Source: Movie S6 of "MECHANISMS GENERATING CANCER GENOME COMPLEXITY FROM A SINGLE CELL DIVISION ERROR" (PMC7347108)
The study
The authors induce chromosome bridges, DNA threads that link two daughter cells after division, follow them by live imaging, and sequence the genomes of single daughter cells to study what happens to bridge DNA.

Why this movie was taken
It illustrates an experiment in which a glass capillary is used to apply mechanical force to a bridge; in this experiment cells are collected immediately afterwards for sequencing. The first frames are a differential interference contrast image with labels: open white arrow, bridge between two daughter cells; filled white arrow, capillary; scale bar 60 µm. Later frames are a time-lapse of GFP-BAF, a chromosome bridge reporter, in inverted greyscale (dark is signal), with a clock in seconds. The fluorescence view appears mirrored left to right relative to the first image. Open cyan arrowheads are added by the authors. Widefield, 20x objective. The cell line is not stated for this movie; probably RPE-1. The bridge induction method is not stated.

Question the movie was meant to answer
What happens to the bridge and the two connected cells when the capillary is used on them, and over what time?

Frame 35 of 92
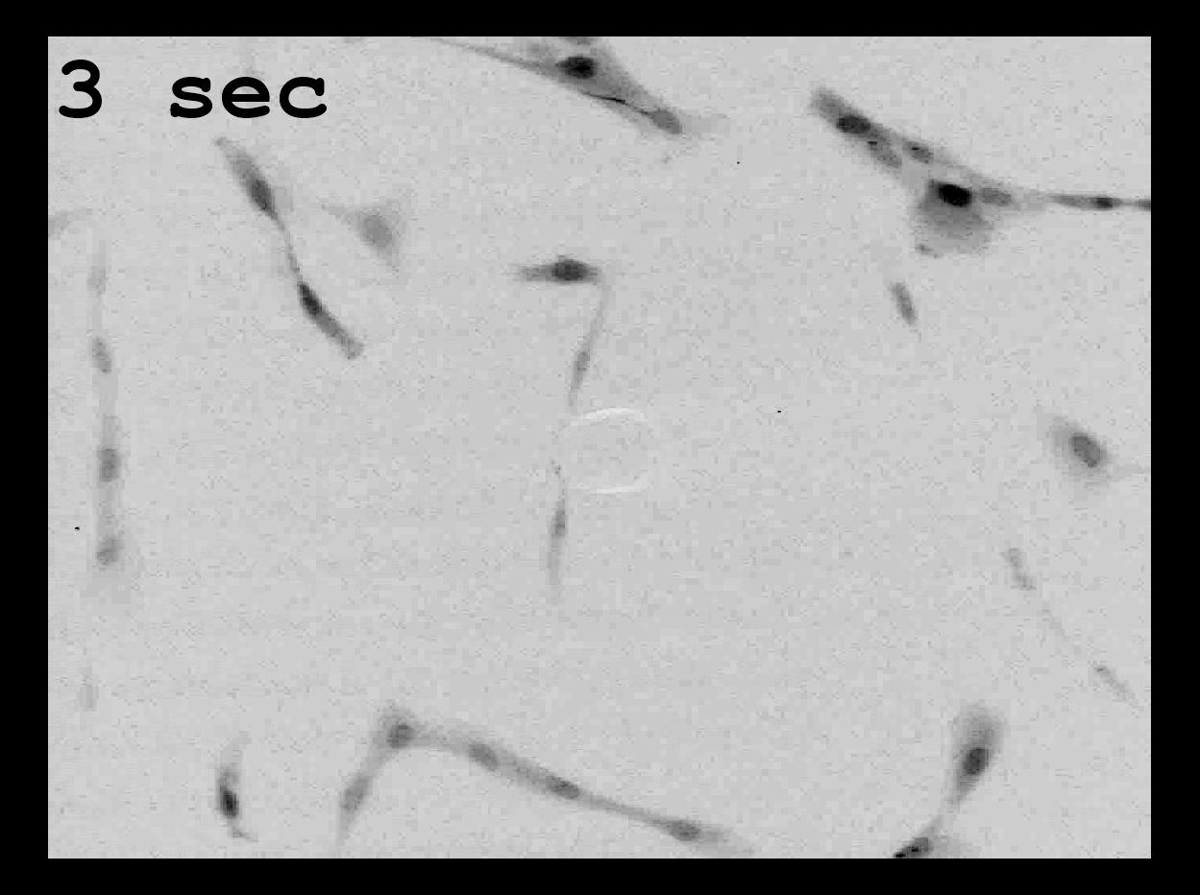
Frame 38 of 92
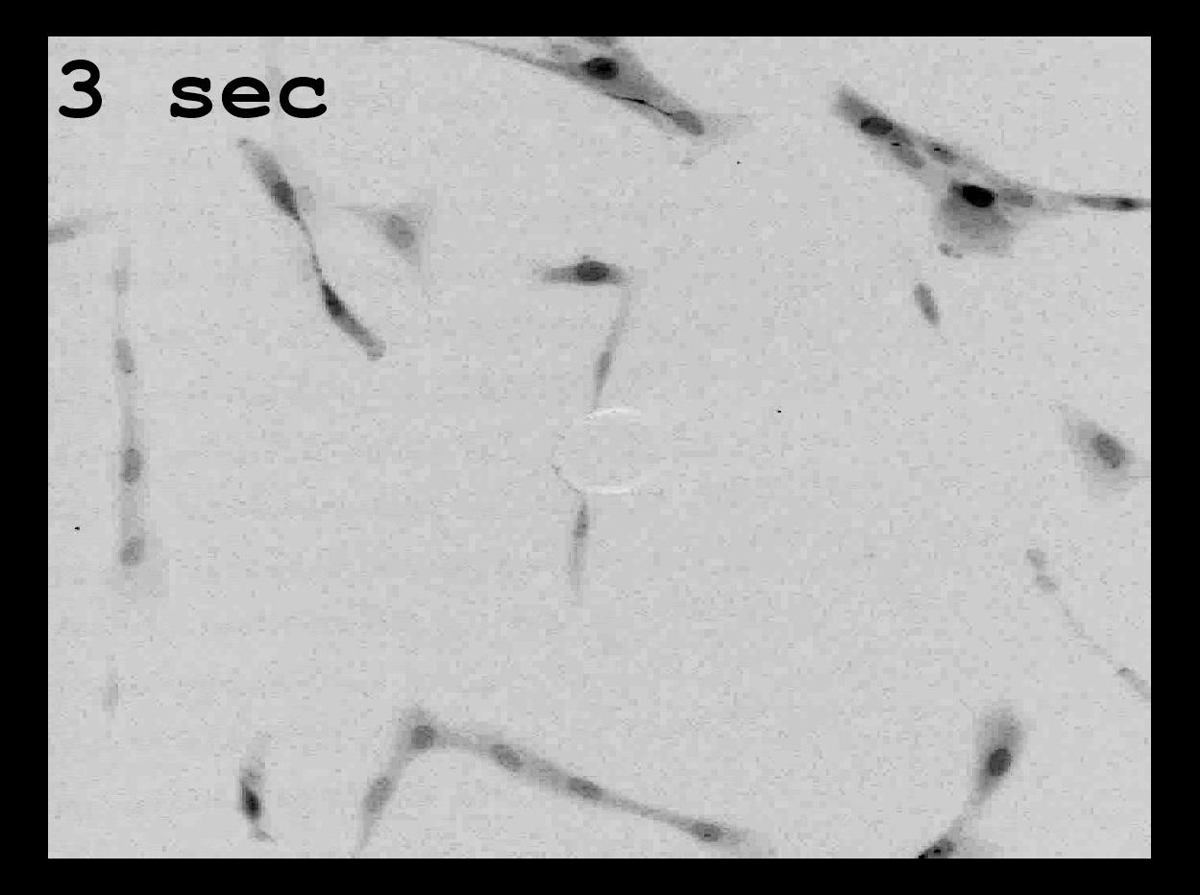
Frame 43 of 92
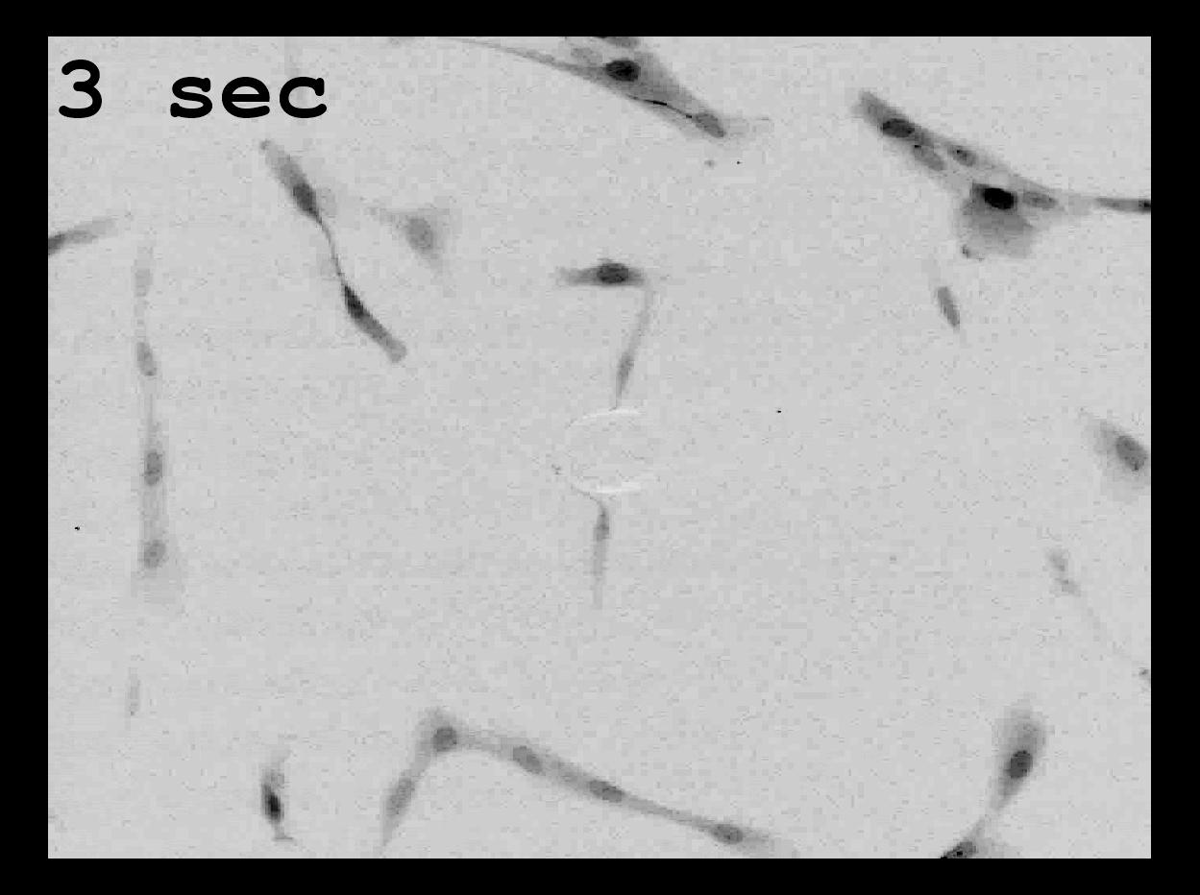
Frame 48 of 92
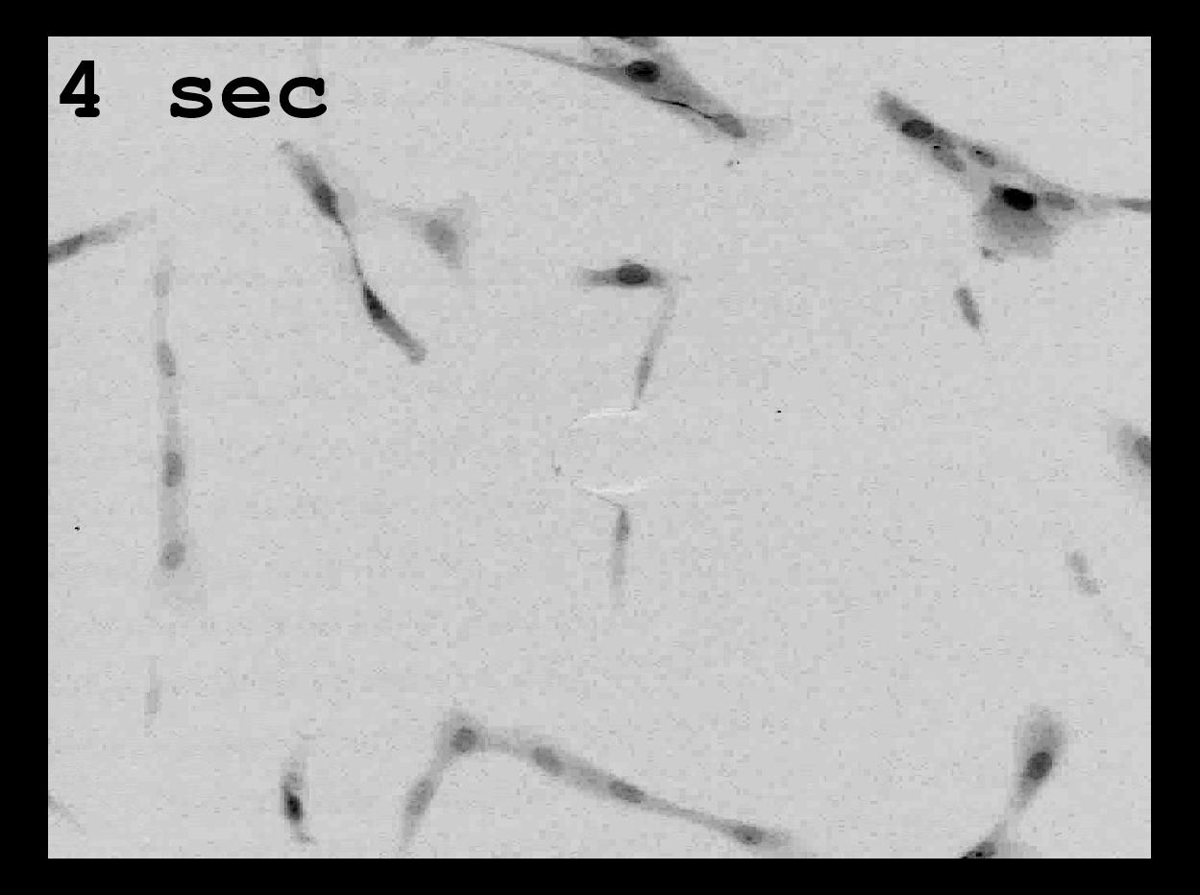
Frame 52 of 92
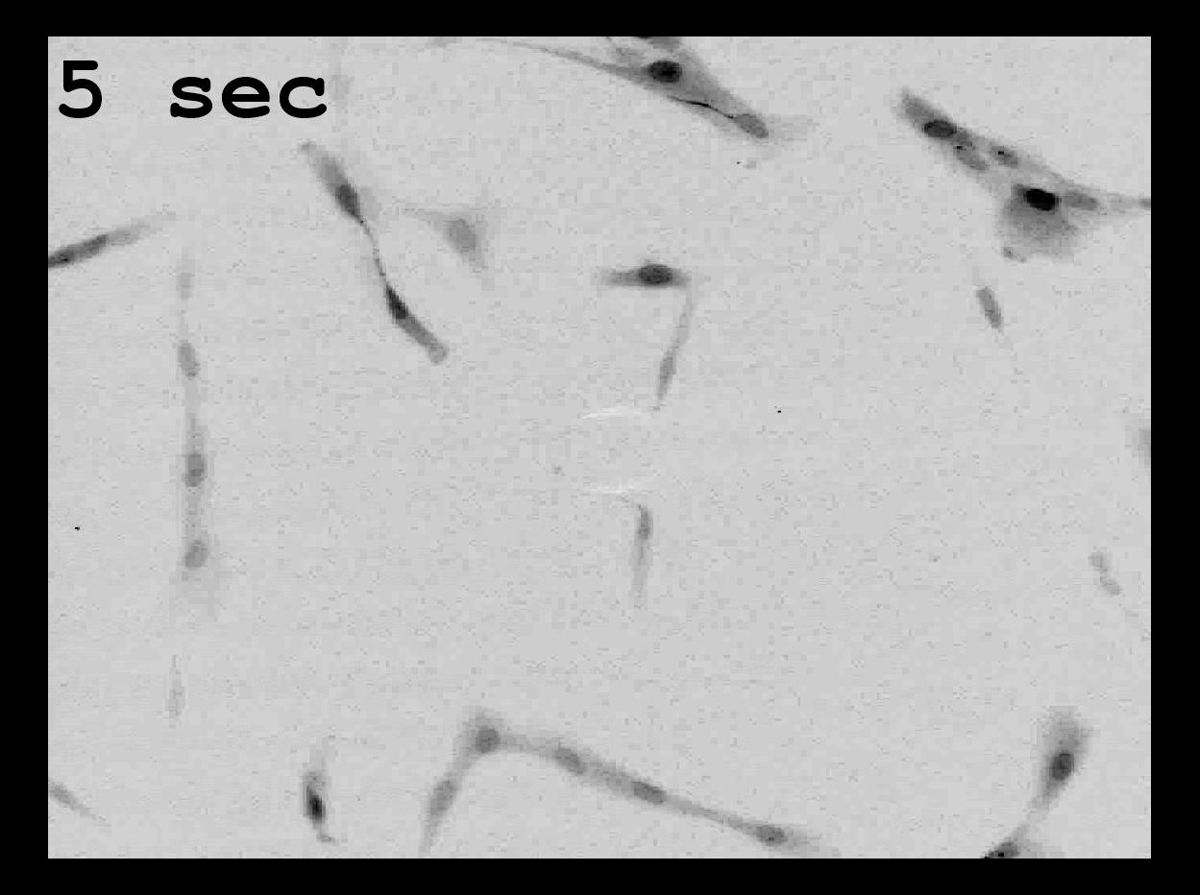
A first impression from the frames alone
Force alone parts the bridge about 3 s after engagement, while both cells stay anchored. Seen: the thread is caught at about 2.7 s, the upper arm lets go at about 5.6 s and the lower arm is slack by about 6.5 s. The nuclei stay about 84 µm apart, and untouched bridges on the same moving dish persist. Established: natural bridges can last for hours. Inference: a few seconds leaves little room for slow nuclease digestion, so mechanical overload of chromatin and its sleeve is the simplest cause. The DNA itself could still have been weakened beforehand.

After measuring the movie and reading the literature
Glass tip snaps DNA bridge within seconds
In the one cell pair filmed, the DNA thread joining two sister cells is drawn round a fixed glass capillary and parts within about four seconds while both cells stay where they were, which is the result the authors made the movie to show.

What could not be tested comes first. This is one cell pair in one movie. No force was measured, and there was no sham pass, no nuclease or myosin block during pulling, and no second DNA label. 'Force alone' is therefore an inference.

What is seen agrees with the first reader. Two sister cells are joined by a thin GFP-BAF thread, and the dish is driven past a fixed glass capillary at about 20 µm/s. The thread meets the glass at frames 33-36 (about 3 s), bends round its front, and lengthens from 51 to about 85 µm by frames 42-44. The upper arm comes free at about frame 57 (5.6 s) and the lower recoils between frames 62 and 64 (6.2-6.4 s). The break itself is hidden. Glass rim brightness masks the arms, and the faint segment in front of the capillary is in several blocks no stronger than the worst control window. A break about 1-2.8 s after contact, with both arms free by about 3.5 s, is as much as can be said.

The thread then stays absent. Aligned on the cells, it stood 10 grey levels above background before contact and is flat afterwards; a second method agrees. Short stubs remain, beaded above and bent below. Both nuclei moved with five tracked points on other cells to within two pixels. One untouched linked pair kept its link throughout, but that link is about six times stronger than the thread, so it controls for stage motion better than for bridge fragility.

Mechanical load from the capillary is the best explanation for this pair (about 90%). It follows contact by seconds, occurs at the glass, and both arms recoil; natural breakage has a median of about ten hours. Stretching to failure cannot be told from shear between glass and dish, and earlier weakening of the DNA is possible. The interpretation is partly supported.

It is also the paper's own result. The text says a capillary was used to break bridges mechanically and cites this movie; the caption labels the broken ends; Figs 4A and S8A draw stretching then breakage and plot reciprocal copy-number changes in cells taken immediately. The authors use it to argue that mechanical force can break and fragment bridge DNA. A review repeats it. Only the seconds, the stretch and the recoil were not found in print, and these rest on one faint thread.

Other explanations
1. Shear or pinching between glass rim and dish rather than tensile overload. For: the break site is hidden by the rim. Against: the thread lengthens to about 85 µm first and both arms recoil. About 25%, within mechanical breakage; not separable here.
2. Thread slips off intact or thins below detection. Against: no line between stubs in frames 68-74 where the same measure gave 10 levels before contact, and the freed arms recoil separately. For: a very thin DNA strand could escape GFP-BAF widefield imaging. About 5%.
3. Nuclease as main cause within seconds: under 3%. Earlier weakening of the DNA is untested and quite possible. The paper finds no TREX1 effect on spontaneous lifetime, a different experiment.
4. Coincident natural breakage: with a median life of about 10 h, roughly 1 in 10,000 or less for a given 3 s (inference, constant rate assumed).
5. Drift, focus or display artefact: not supported, since neighbours move rigidly together and a second link stays visible.

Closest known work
PMC7347108 (source, opened; nearest): same experiment, same conclusion. Left over: the seconds, the stretch and the recoil, which I did not find stated.
PMC8160109 (review, opened by keyword): restates that bridges were severed with glass capillaries and that breaks result; no kinetics.
PMC8505897 (opened by keyword): mitotic CRISPR-made bridges break more often with greater kinetochore distance; correlative, spindle-based, no capillary in the passages returned.
PMC12528419 (opened by keyword): LINC-dependent tension on nuclei joined by bridges in cytokinesis; no external pulling in the passages returned.
PMC10131833 (abstract only): ANKLE1 nuclease processes bridges, the enzymatic alternative.

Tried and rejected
Mirroring of the fluorescence view: rejected. Thread still crossing the gap in frames 74-75: traced to the arrowhead present from frame 75. Dark dot at the capillary front and dot at x 780: fixed in the image and, at the front, present before contact, so not bridge material. Exact break frame from front-segment brightness: rejected, controls as high. Stage motion by whole-image correlation underestimated the shift; direct tracking used. Counting several untouched bridges: only one link was measured, and it is much stronger than the test thread.

